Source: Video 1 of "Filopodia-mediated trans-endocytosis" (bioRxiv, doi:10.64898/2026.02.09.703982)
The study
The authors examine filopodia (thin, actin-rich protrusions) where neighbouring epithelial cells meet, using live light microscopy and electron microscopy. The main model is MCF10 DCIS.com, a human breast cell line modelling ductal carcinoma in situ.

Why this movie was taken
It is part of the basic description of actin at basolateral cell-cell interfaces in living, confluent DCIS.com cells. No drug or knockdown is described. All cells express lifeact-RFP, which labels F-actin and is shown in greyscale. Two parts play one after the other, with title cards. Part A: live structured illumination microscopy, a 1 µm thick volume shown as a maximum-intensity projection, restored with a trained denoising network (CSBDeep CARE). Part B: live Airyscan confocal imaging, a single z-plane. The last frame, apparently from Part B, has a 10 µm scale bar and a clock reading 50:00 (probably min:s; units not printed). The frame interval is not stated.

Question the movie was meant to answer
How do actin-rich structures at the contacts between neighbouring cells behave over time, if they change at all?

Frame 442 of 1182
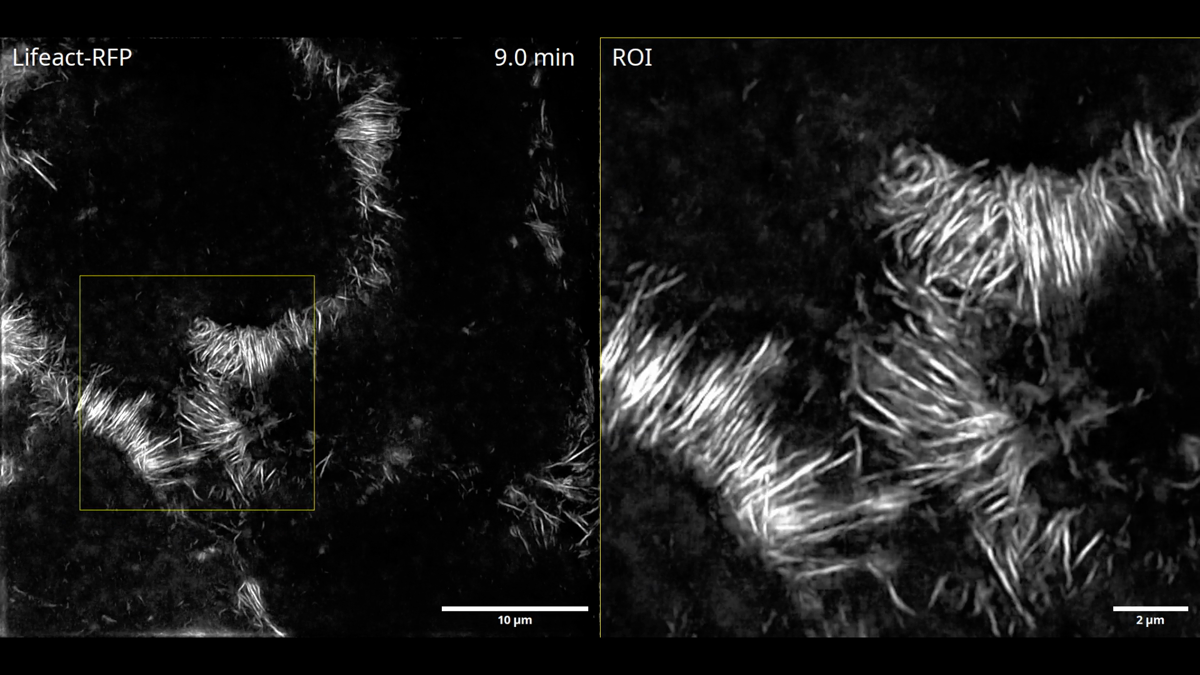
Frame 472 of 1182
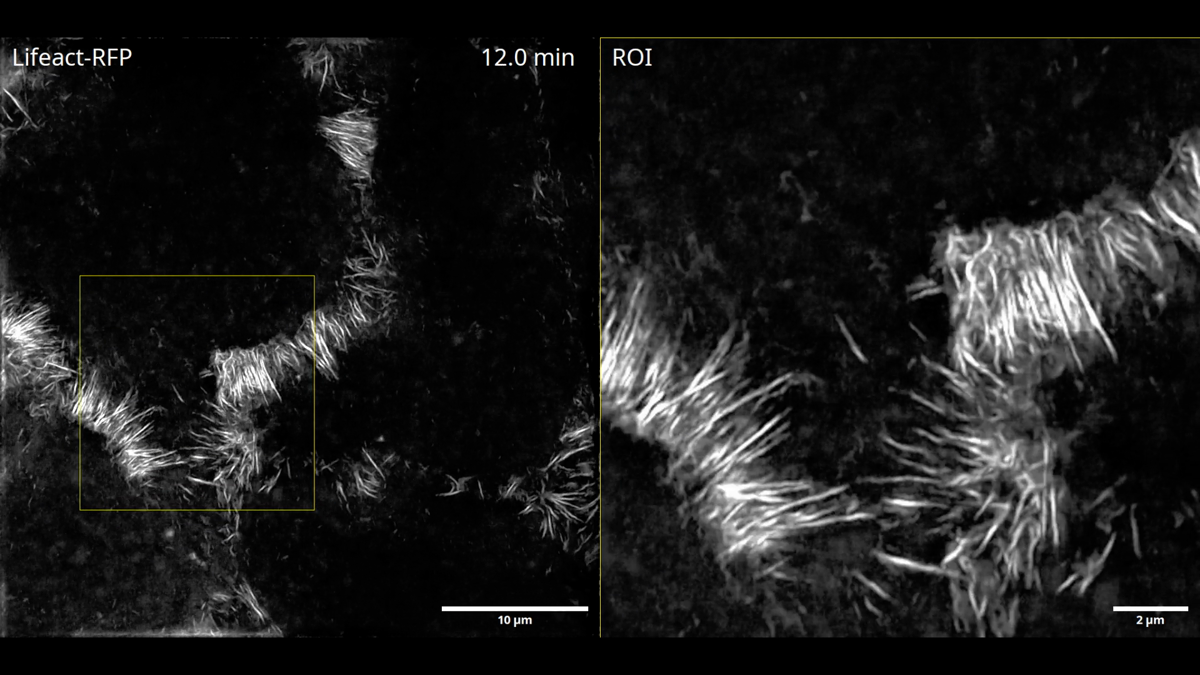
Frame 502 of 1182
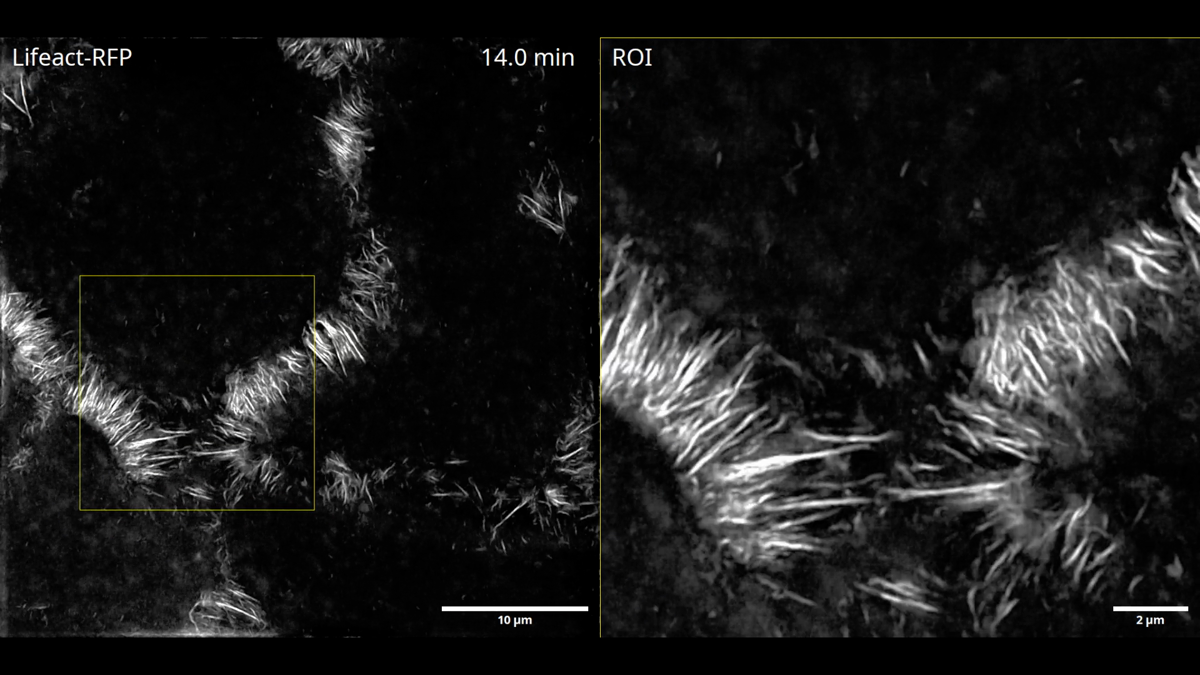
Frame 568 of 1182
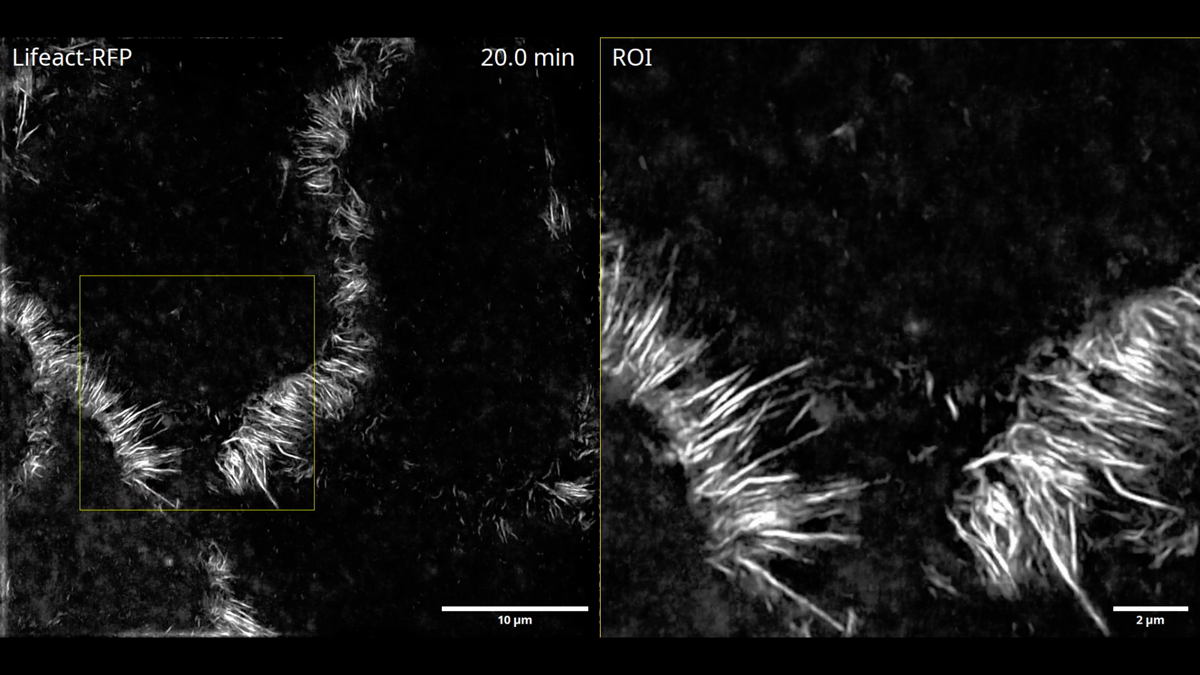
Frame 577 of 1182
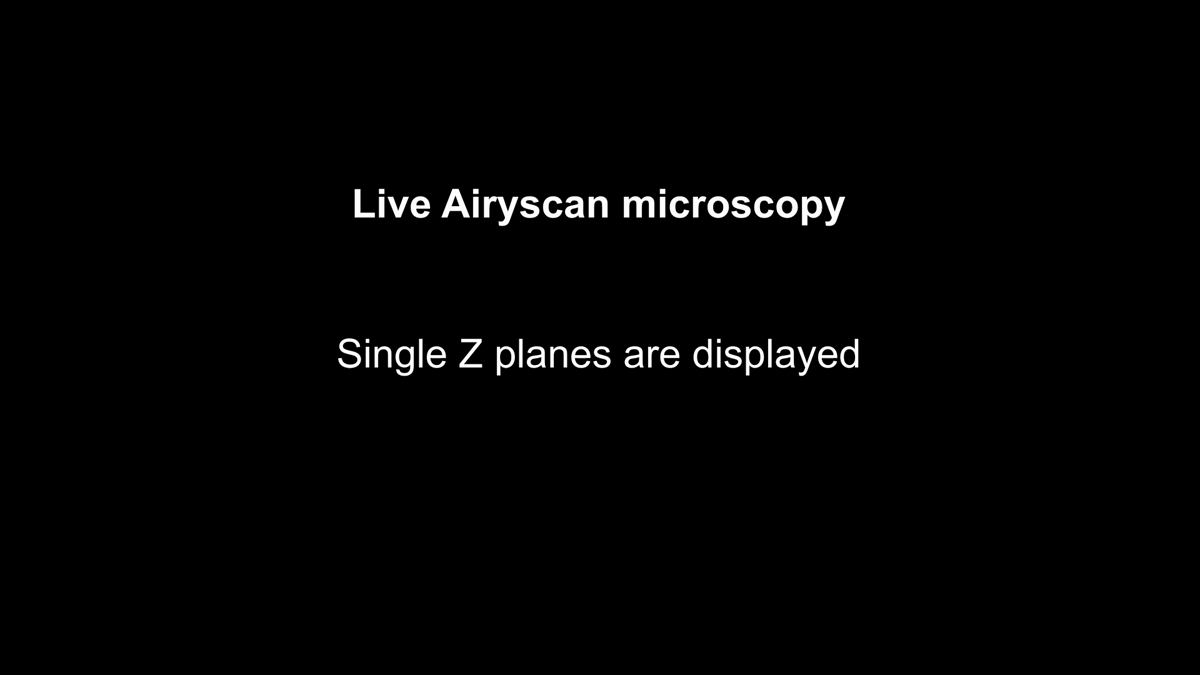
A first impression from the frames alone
Opposed arrays make and break long filopodial bridges, possibly leaving remnants. Seen: at 14-14.5 min straight bundles reach across the wedge as apparently continuous tracks over 4 µm long; at 17.5 min a bundle from the left array ends in a bright diffuse knob, with a thin isolated segment between it and the right array; by 20 min the arrays stand apart, both still dense. Inference: this sequence suits adhesive tip or side-to-side contacts that form, carry load and separate, with the knob marking a former attachment. It could also be bundles leaving the 1 µm slice.

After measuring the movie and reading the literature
Neighbouring cells' actin spikes briefly line up
In one gap, thin actin spikes reaching from two facing arrays formed a continuous-looking track for about two minutes and then lost it; the bright knob proposed as its broken end lay about 2 micrometres to one side and had a faint precursor there before the track was lost.

First, what could not be tested: with one label in all cells, no depth stack and 30-s sampling, ownership, contact, adhesion and load are unknown. The case is one wedge, one track and one loss.

Two dense combs of filopodia flank a wedge that opens near a place where several cells meet. The first reader proposed adhesive links that carry load and break, leaving a knob.

The track is there as displayed. Its weakest tenth rises from 24 grey levels at 14.0 min to 94-119 in four consecutive acquisitions, 14.5-16.0 min, then falls to 40 and 20. It starts half a minute later than stated. Magnified, two bundles seem to lie alongside each other and later meet at a kink. Is it chance? A local null, joining halves from the same minutes with small shifts, matched the four values in 16, 1.4, 13 and 19% of pairs, so only one passes 5%; a whole-wedge test was inconclusive. A wider null, with halves further apart in time or position, gave no run of even three in 52 series, against four in reality. Its threshold was set afterwards. I conclude that repeated alignment is unlikely to be accidental, while no single frame proves a bridge.

The remnant reading fails on position. The knob brightens at 16.5-17.5 min, in the first acquisition after the loss, which does favour a link. Yet the track lay 1.8-2.0 µm away in all four of its time points, and a faint branched patch sits at the knob's place at 16.0 min, track intact. The isolated segment is on the knob's row, not the bridge's. A bundle swinging up within 30 s cannot be excluded.

Load has no support. The gap went from 2.0 to 3.6 µm while the track persisted, and was 3.5 µm after its loss. It was also 3.0-3.4 µm before the track formed, so it fluctuates, and fast recoil would be missed.

I favour ordinary filopodial turnover with brief overlap; short adhesive contact is the main rival. Slice loss or restoration may contribute.

The paper already describes protrusion, bending, retraction and filopodia occupying transient gaps (Figs 1C, S1A), though I found no mention of this bridging. The nearest paper opened, PMC3788765, shows filopodia-filopodia contacts that detach in neurons; PMC5339884 shows filopodia starting contact between fly epithelial edges. None of three other movies showed a bridge, though they were only sampled. What remains is a single, unproven example of a known kind.

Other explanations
1) Real adhesive filopodium-to-filopodium contact that later separates, no claim on load: about 22%. For: a 4-time-point run not reached in 0 of 52 mismatched series; gap rises from 2.0 to 3.6 µm while the track persists. Against: no adhesion marker; in the stricter local null only 1 of 4 time points passes. Alignment alone also fits a single long filopodium or mere proximity.
2) First reader's full version (load, breakage, knob as remnant): about 3%. Against: knob off axis in 4 of 4 track time points with a faint precursor; no step at 1 of 1 losses. For: the knob brightens in the first acquisition after the loss. A fast recoil, or a left bundle swinging up to the knob within 30 s, would be missed.
3) Mainly slice loss or joining by projection, SIM or CARE: about 7%. For: 1 µm slab, maximum projection, learned restoration. Against: the track recurs in 4 separate acquisitions and nearby arrays stay bright. No raw data or z-stack was available to test it.

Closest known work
Nearest opened: PMC3788765 (passages): hippocampal dendritic filopodia make transient filopodia-filopodia contacts with cadherin, nectin and ZO-1, most lasting at least 1 h before detachment and retraction. Same: filopodia meet and part. Differs: neurons, far longer contacts, adhesion proteins shown.
PMC5339884 (passages): in Drosophila dorsal closure filopodia initiate contact between opposing epithelial edges. Same: facing epithelial edges. Differs: a closing tissue in vivo.
Left as new: only a single example of a brief (about 2 min) alignment in an opening gap of DCIS.com cells, contact unproven.
Endothelial filopodia-like bridges (Hoelzle and Svitkina) is a lead from memory; the attempt to open it failed and searches did not return it.

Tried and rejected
Whole-wedge connectivity against vertical-shift nulls: did not separate bridge frames reliably; e.g. at 14.5 min 53 against null median 51, and at 15.0-15.5 min the largest null equalled or nearly equalled the real value. This goes against the bridge, but the test admits other bundles. Local mismatched-half null: 1 of 4 passes; against. Phase correlation for recoil: erratic, mostly near zero, and no positive control, so no use. Lower track: bright at many times, including 11-11.5 min when the arrays were close, so no lifetime is claimed. Video 5 Part B: one filopodium dims and shortens in under 2 min; not an opposed bridge.

